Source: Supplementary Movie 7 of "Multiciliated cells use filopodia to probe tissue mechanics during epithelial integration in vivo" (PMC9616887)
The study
The authors film the skin of living Xenopus laevis embryos at early neurula stage (about stage 13), where multiciliated cell (MCC) precursors move up from a deeper layer and integrate into the superficial epithelium of goblet cells. They ask how the incoming cell and the overlying epithelium interact mechanically. Vertices are the points where three or more goblet cells meet.

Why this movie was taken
It is a close-up of one integrating MCC and the vertices above it, with no perturbation described. The MCC expresses LifeAct-RFP from the α-tubulin promoter (F-actin, shown green). Goblet cells express LSR-GFP from the nectin promoter (shown magenta); LSR is a vertex protein that extends basolaterally as a string-like structure. It is a single-panel 3D rendering of confocal stacks, seemingly seen from the side with the epithelial surface towards the top (orientation is not stated). The printed clock runs from 0 to 6 min over 7 frames, so about 1 min per frame. No scale bar is given.

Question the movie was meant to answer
How do the MCC's F-actin and the goblet cell vertex signal behave relative to each other over time, in position, shape and length?

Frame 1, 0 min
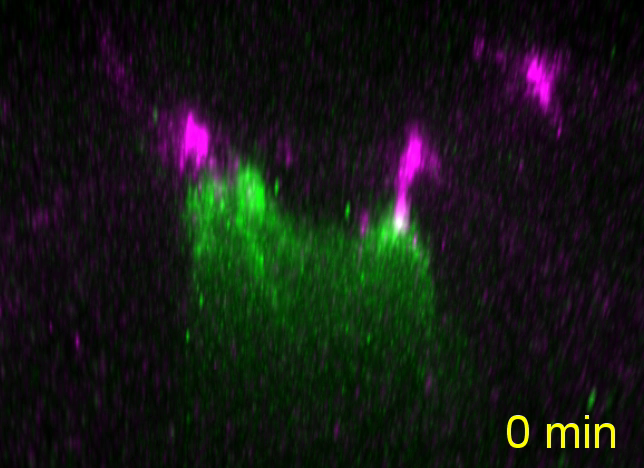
A multiciliated cell (MCC) precursor is sitting beneath the goblet cell layer with its actin concentrated where it meets the vertices above. These precursors arise in the deep layer of the epidermis, and earlier work shows that they move up and squeeze between goblet cells at vertices, where an opening can form without breaking the epithelial seal. LSR marks these corners in the goblet cells and continues basolaterally as a string, giving a cell beneath something to contact. LifeAct is expressed only in the MCC, so the F-actin seen here belongs to the incoming cell. The movie asks whether that actin and the LSR string move, lengthen and shorten together, as expected if the MCC mechanically engages the vertex.

At 0 min the MCC's upper side carries two actin-rich peaks with a lower, dimmer saddle between them, and each peak lies under or beside a vertex. At one, LSR extends down as a thin string whose lower end overlaps the actin tip. At the other, LSR is shorter and compact, just above broader actin. A third vertex, away from the MCC, has no actin beneath it. The overlap suggests contact, but axial blur prevents proof of attachment, and one frame cannot show pulling.

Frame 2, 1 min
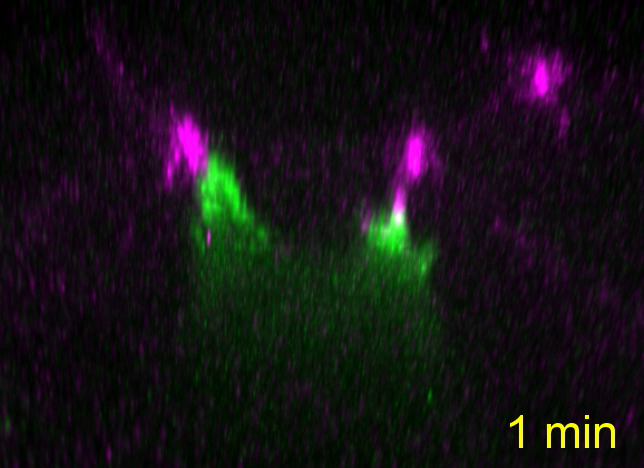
Over this minute the MCC gathers its actin at the two vertex contacts while the surface between them sinks basally. At the compact vertex, the two actin lobes give way to a single tapered peak whose tip now abuts the LSR. At the string-bearing vertex, actin becomes a denser, brighter patch around the string's lower end, with a small shoulder on its outer side. The saddle between the peaks loses about half its signal and its upper edge drops by roughly a fifth of the string's length, while both peaks brighten slightly. Bleaching or a focus change alone would not explain this. Local actin assembly, or flow of cortical actin toward the contacts as the rest of the cell draws back, probably contributes; LifeAct cannot separate them.

The LSR string keeps its overlap with actin at the same depth, and the overlap moves slightly toward the MCC, tilting the string. The string thins midway, leaving a denser upper part and a narrow lower stem, which could reflect tension or uneven LSR. The vertex without MCC actin also changes shape, becoming more compact, so small LSR changes alone are not evidence of pulling.

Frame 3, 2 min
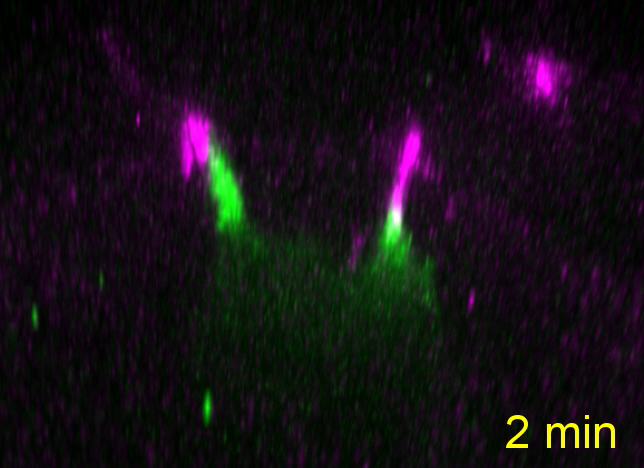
The MCC pushes a slender actin protrusion up toward the compact vertex and sharpens its other contact into a cone. Under the compact vertex, the broad peak becomes a dense, slanted finger that is brighter than before, and its tip advances apically to overlap the inner side of the LSR, where before the two only abutted. Loss of the surrounding actin would narrow the peak but not lengthen and brighten it, so filament assembly and bundling in a filopodium-like protrusion is more likely. At the other vertex, the wide actin patch becomes a cone tapering directly into the lower end of the LSR string. Here total actin falls a little, so bundling, contraction or loss of surrounding actin could each explain the change.

The LSR string is now straighter and more continuous, so its midway thinning at 1 min was transient and is poor evidence of tension. Its actin-overlapped end stays almost in place and the string's length barely changes, so the MCC maintains this contact without visibly pulling the string longer. The alignment of actin and string fits a mechanical link but does not demonstrate force.

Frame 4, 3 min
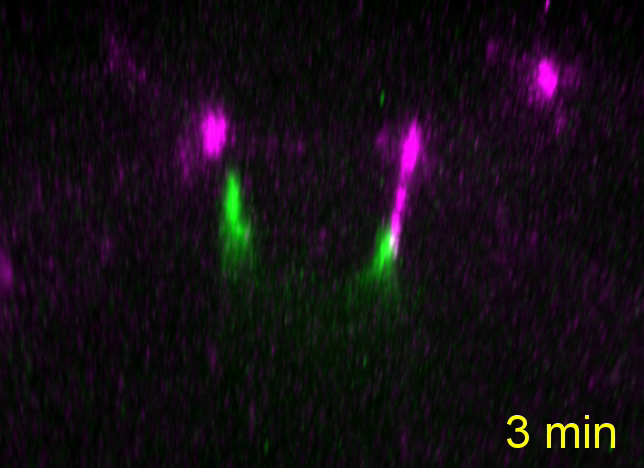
The MCC now seems to pull on the LSR string: its actin contact retreats basally and the string lengthens with it. The string's lower end descends with the actin while its upper end rises only slightly, making the string roughly a quarter longer, with a thin lower stem. The overlap between actin and LSR persists but shrinks to about half its area. The MCC's surface between the contacts also sinks, so the cell as a whole is probably drawing back rather than shortening one protrusion. The vertex away from the MCC barely moves, so whole-tissue drift is unlikely. Actomyosin contraction in the MCC, transmitted through adhesion to the goblet cells, would probably explain this, but new LSR along the vertex or a tilt of the string could also lengthen it, and myosin and force are not imaged.

At the compact vertex, the MCC's actin finger thins and withdraws even further, but here a narrow gap opens below the LSR. The LSR loses its lower lobe and shifts inward over the MCC and slightly apically, so this contact has either slipped or is now joined by membrane that neither marker shows. The two contacts therefore respond differently while the cell retreats from both.

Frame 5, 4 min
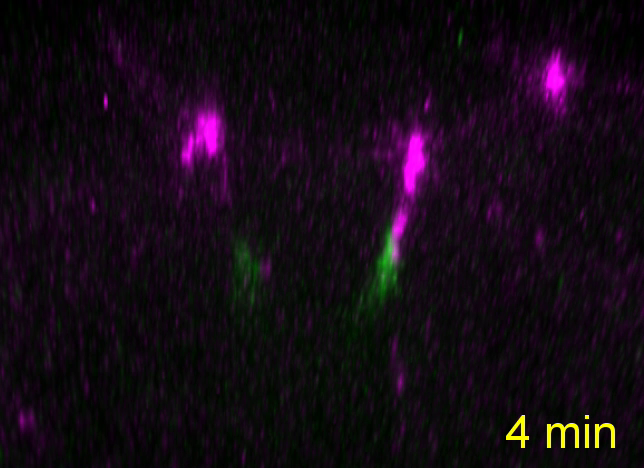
The MCC fades and withdraws from beneath the vertices, and its last strong actin is the contact on the LSR string. Under the compact vertex the actin finger collapses into a faint remnant whose top lies much deeper, widening the gap below the LSR. The cell body and saddle fade almost to background in the same minute, so this loss is not specific to that contact; disassembly, movement out of the imaged volume and bleaching could all add to it. The string-bearing contact is the exception, losing less than half of its peak signal. The goblet cell LSR at the compact vertex becomes two-lobed, and a very faint thread points down toward the remnant. It may be a stretched basolateral link, but it is close to background, so slippage is still possible.

At the other vertex, the MCC's actin is drawn out along the string's axis, still overlapping its lower end over a smaller area. The string stays near its 3 min length. Its upper end settles basally, but only back to about its depth at 0–1 min, so this is weak evidence that a pull has reached the vertex. LSR thins between a dense upper part and a lower segment, perhaps from stretching or uneven LSR, since similar thinning earlier reversed.

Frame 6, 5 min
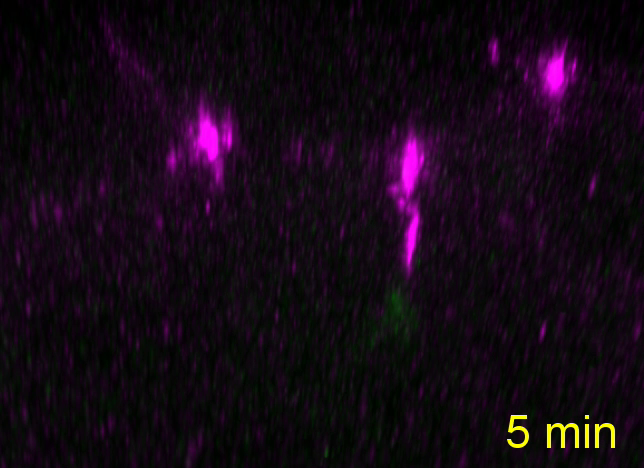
The MCC now withdraws its actin from the LSR string, ending the overlap seen since 0 min. The remaining actin is a faint, diffuse patch lying deeper, with a gap between it and the string's tip, and the actin beneath the compact vertex has disappeared. Filament disassembly or retraction of the contact probably explains this, although bleaching or movement out of the imaged volume could add to the dimming.

The goblet cell string does not recoil: it stays about as long as at 4 min, with its lower end slightly deeper. It also stands more upright, its lower part swinging outward from the MCC, as expected if a sideways pull eased. Persistent length could mean slow relaxation, or a link through membrane that neither marker shows. LSR in the lower segment is brighter and offset from the upper part, so redistribution or bending is also possible. The faint thread at the compact vertex is now only a short tail, weakening the case for a stretched link there.

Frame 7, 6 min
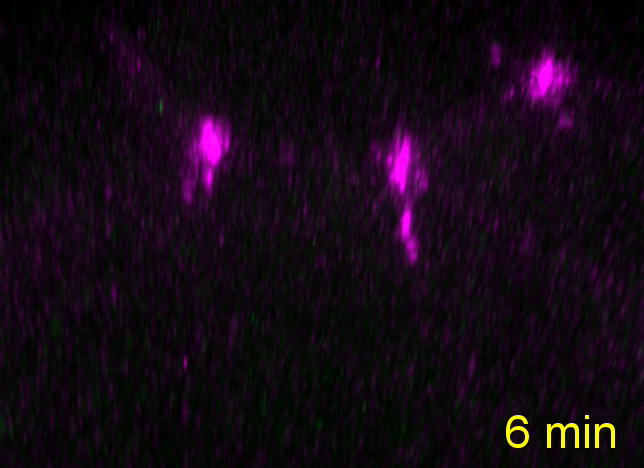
The MCC no longer has detectable actin at either vertex, and the goblet cell LSR string begins at most a slight relaxation. Its lower end rises a little, shortening the string by roughly 5–10%, while the once continuous lower segment breaks into a short bright piece and a dimmer bead at the tip. Release of a pull would allow this shortening, but fading or redistribution of LSR at the tip would look the same. The string's upper part shifts toward the MCC, but so does the vertex away from it, so this probably reflects tissue movement.

At the compact vertex, LSR is rounder and extends short basal tails with no visible actin beneath, so small LSR extensions do not by themselves report pulling.

Overall, the string lengthened as overlapping actin retreated, then outlasted the actin with little recoil. That fits a transient pull, though LifeAct bleaching or MCC movement out of the volume could contribute to the final actin loss.

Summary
During radial intercalation, an MCC precursor must find and open a goblet cell vertex. Here the MCC starts with two actin-rich peaks, one beneath a compact LSR vertex and one overlapping the lower end of an LSR string (0 min). By 1 min the MCC surface between the peaks sinks and dims while the peaks stay bright, and by 2 min a slender protrusion extends onto the compact vertex and a cone aligns with the string. At 3 min both retreat basally. The string's lower end descends with the actin, lengthening the string by roughly a quarter, while a gap opens at the compact vertex. At 4 min the cell body fades almost to background and the compact-vertex contact collapses, leaving actin mainly on the string, which stays long. By 5 min the actin has separated from the string, and by 6 min none is detectable. The goblet cell string persists, shortening only about 5–10%. A transient actomyosin pull through adhesion probably explains the sequence, but myosin, adhesion and force were not imaged.

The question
The movie answers this partly. At one vertex, MCC actin and goblet cell LSR stay overlapped from 0 to 4 min; actin narrows into a cone aligned with the string (2 min), then both descend together as the string lengthens (3 min), while the overlap shrinks. This coupling ends by 5 min, when actin has receded from a string that remains long. The compact vertex differs: actin extends to overlap LSR at 2 min, then withdraws without drawing out a comparable string. The distant vertex without MCC actin moves little as the string lengthens, arguing against tissue drift. The study's orthogonal view (Supplementary Movie 8) also shows a string lengthening as the MCC surface recedes. However, strings in Supplementary Movie 13 hang well below vertices and vary in length with little or no MCC actin visible, so length alone does not report pull. One cell, minute sampling and fading LifeAct leave causation and the timing of release uncertain.

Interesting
First, the LSR string keeps more than half of its added length after visible actin leaves. The goblet cell vertex may yield or relax slowly, unlabelled membrane may still hold it, or LSR may have extended along the vertex. Confidence is moderate for the persistence, low for the cause. Cutting the contact with a laser while imaging a membrane marker would help separate these.

Second, the MCC's two contacts retreat in the same minute, but only one lengthens LSR, although the other retreats further. One cell may withdraw as a whole while adhesion differs between vertices, perhaps letting it select a site. Confidence is moderate for the divergence, low for selection. Imaging myosin and adhesion proteins at both contacts, then following which vertex the MCC enters, would test this.

Third, the MCC body and saddle dim, and the saddle sinks, before the contacts fade, as if the cell draws back while filaments concentrate at its contacts. Confidence is moderate for early brightening at the contacts as the saddle dims, low for the cause, because bleaching and focus also contribute. Photoactivatable actin, with a volume marker in the MCC, would distinguish flow and retreat from local assembly or loss.

